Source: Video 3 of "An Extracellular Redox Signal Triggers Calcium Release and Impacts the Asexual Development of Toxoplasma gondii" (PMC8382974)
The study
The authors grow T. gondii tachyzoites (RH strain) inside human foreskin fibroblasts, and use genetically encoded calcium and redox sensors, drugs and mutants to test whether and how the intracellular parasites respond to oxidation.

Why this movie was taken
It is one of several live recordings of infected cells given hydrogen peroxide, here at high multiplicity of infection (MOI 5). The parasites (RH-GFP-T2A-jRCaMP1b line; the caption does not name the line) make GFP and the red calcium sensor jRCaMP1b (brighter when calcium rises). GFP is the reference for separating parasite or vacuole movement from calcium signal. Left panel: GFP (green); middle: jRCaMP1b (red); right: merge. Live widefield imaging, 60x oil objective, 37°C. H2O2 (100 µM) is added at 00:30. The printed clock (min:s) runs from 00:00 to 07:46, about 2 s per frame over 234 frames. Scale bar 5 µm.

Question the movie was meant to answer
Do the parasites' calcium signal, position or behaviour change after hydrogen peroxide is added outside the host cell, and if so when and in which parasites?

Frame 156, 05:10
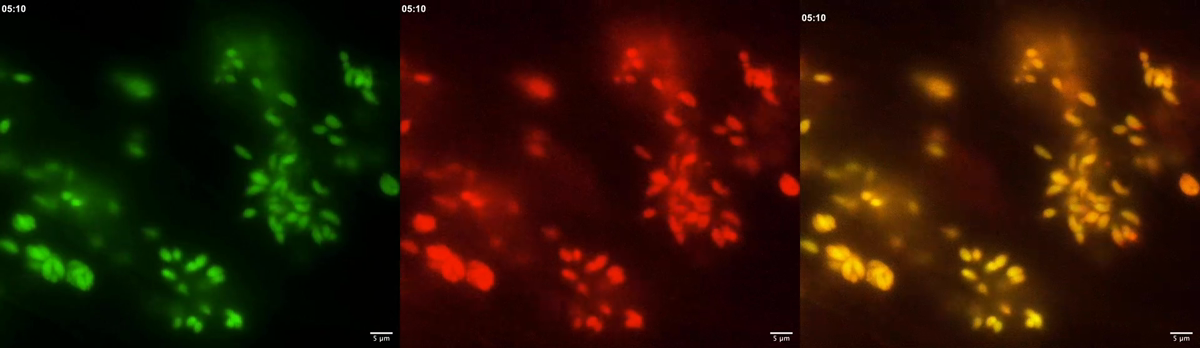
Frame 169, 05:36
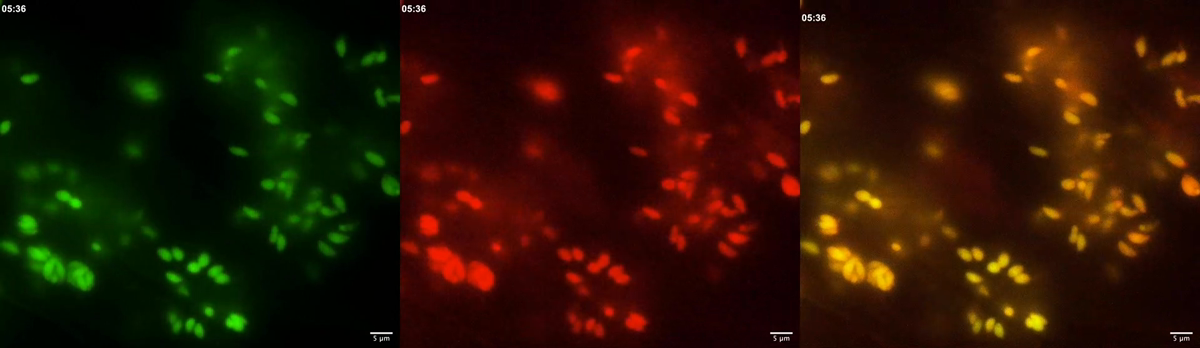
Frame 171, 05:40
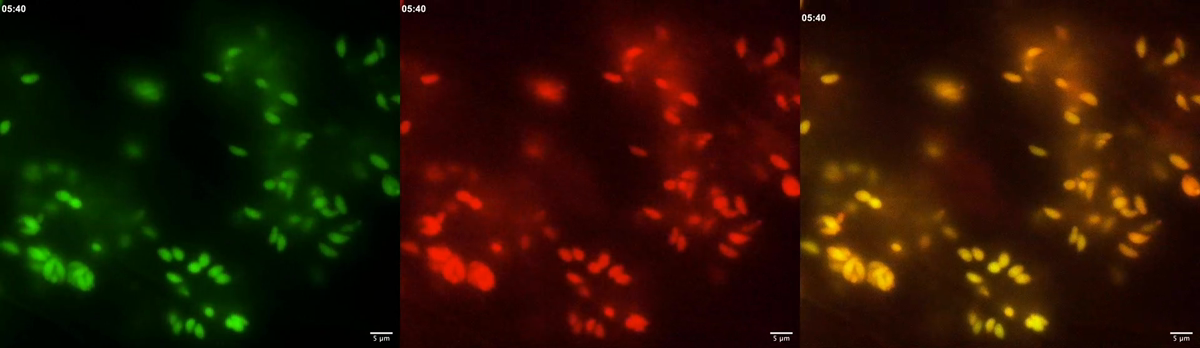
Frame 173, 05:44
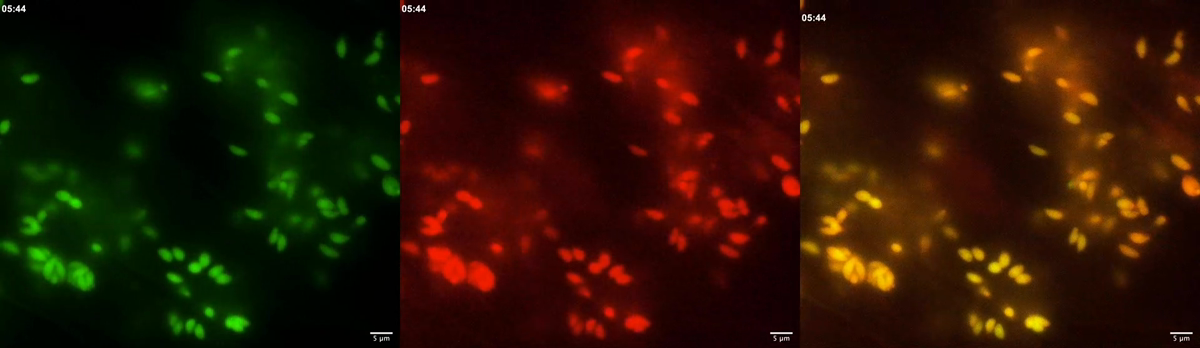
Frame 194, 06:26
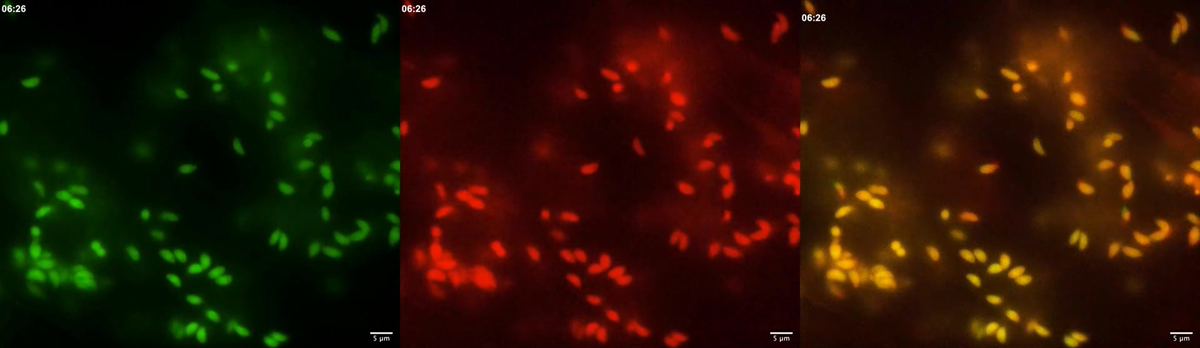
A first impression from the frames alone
Several long-arrested freed parasites have a lower sensor-to-GFP balance than the gliding cells around them. Seen: after dispersal, the slender parasite and the V-shaped pair stay almost fixed for about two minutes or more and look GFP-rich, while parasites that travel nearby look more sensor-rich. The immobile lobed-cluster cells are also relatively GFP-rich. The slender and paired cells lie within the area into which the more sensor-rich central rosettes scattered. The match is incomplete, because a static trio near the former deep vacuole stays sensor-rich. Inference: some freed cells may have returned to lower calcium and stopped gliding, so the mixed motility could be a calcium state difference. The notes stress that freed cells stay bright in jRCaMP1b whether moving or still and do not describe this subset.

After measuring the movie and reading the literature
Still freed parasites look greener; cause unproven
In one field of Toxoplasma parasites freed after peroxide, those that stay still mostly have a lower calcium-sensor-to-GFP ratio than those that glide (22 of 30 still tracks below the field median, 14 of 15 moving tracks above it), but single parasites change little when they move or stop, so a calcium fall that halts them is not shown.

What the calcium explanation needs is a parasite whose sensor signal drops as it stops, plus calibrated calcium and traced sisters. Only the first can be tested here, and it gives at most a small effect. The cause is therefore untested.

The colour difference itself is real in this one field. After segmentation, tracking, background subtraction and removal of near-clipped cells, the sensor-to-GFP ratio rises with speed across 63 tracks (rho about 0.6): 22 of 30 still tracks lie below the field median and 14 of 15 moving tracks above it. Position, background colour and GFP brightness do not remove it, nor does shuffling within regions. In the central/right area alone it is not significant (n=24, p=0.16). The slender cell, the pair and the lobed cells are lower than nearby movers, though the slender cell is only slightly below the whole-field median.

Within single parasites the link nearly vanishes. Moving is redder than still in 11 of 17 cells, median 2%, p=0.24, where an injected 20% change was recovered. Most variance, 86%, is between tracks. A parasite that arrives at about frame 186 and then stays still is among the reddest in the field.

Some results speak the other way. Eight of 12 stopping cells end lower, by 5% on average, and past speed is weakly related to ratio at two of six lags, uncorrected. Sensor signal fell in only 5 of those 12. The slender cell and the pair rise while still, with sensor signal up, yet among 17 long-still tracks sensor signal rose in 7 while GFP fell in 13, so many rises are GFP fading.

I infer that the ratio is mainly a lasting label of each cell: vacuoles differed before peroxide, and in isolated cells the ratio follows GFP more than peak sensor signal, which is unrelated to speed. A lasting calcium difference is not excluded, since integrated sensor signal does vary with ratio.

The other two movies cannot test this: few freed cells, much clipping, and ionophore in one. The paper analyses vacuoles or counts free parasites. Brighter calcium signal in motile bradyzoites is already reported. The observation stands; the calcium-fall explanation is not supported.

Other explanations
1. Calcium falls and the cell then stops (reader's inference), about 12%, raised after the delayed test. For: 8 of 12 stopping cells end lower, 5 by more than 10%; delayed correlations at 5 and 10 frames; track 105 falls to 0.85 with sensor 0.78 and GFP 0.86 of the moving values. Against: the mean fall is about 5% while still and moving groups differ by about 22%; sensor signal fell in only 5 of the 12, and in 107, 131 and 143 GFP and sensor both rose; 69 and 186 rise; slender and pair do not fall.
2. Lasting calcium set-point, low-calcium cells never start, about 18%. For: association inside regions, high between-cell variance. Against: sensor signal unrelated to speed in isolated cells; static red parasite 166. No test here separates it from sensor or GFP amount.
3. Optics or display as sole cause, about 8%, probably contributing. For: bright-GFP cells have lower ratios, mild flattening of bright values (0.57 to 0.51), red/green edges on moving cells. Against: registration about 0.2 px; relative sharpness unrelated to speed or ratio; integrated and peak measures agree.

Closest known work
Nearest opened: PMC8683080 (passages). Motile bradyzoites had higher GCaMP6f signal, typically oscillating; it cites Lovett and Sibley 2003 (not opened) for oscillating calcium in gliding tachyzoites. Same: motile parasites brighter in a calcium sensor. Differs: bradyzoites, green sensor, oscillation within cells. Left as new: in one peroxide-egress field of tachyzoites the between-cell ratio-speed association, with mostly cell-fixed ratios, which may be partly technical.
PMC4850295 (passages): asynchronous calcium fluxes in individual parasites after Enh1; states that rising calcium stimulates motility; no moving-versus-still comparison in the passages read.
PMC10653799, PMC6005879, PMC11448412: abstract openings only.

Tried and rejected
Clipping: cells with sensor peak >=225 dropped. Misregistration: about 0.2 px. Haze and position: covariates and regional shuffling; association survives, but not in the central/right area alone. Focus and blur: integrated measure and sharpness ratio; rejected as sole cause. Large general fall on stopping: rejected; a fall of about 5% is not. "Still cells regain calcium" as a general claim: withdrawn (sensor up in 7 of 17). A check failed on a script error and was rerun as a check. Limits: display-encoded 8-bit video, one field, fragmented non-independent tracks, cut-offs chosen after viewing.

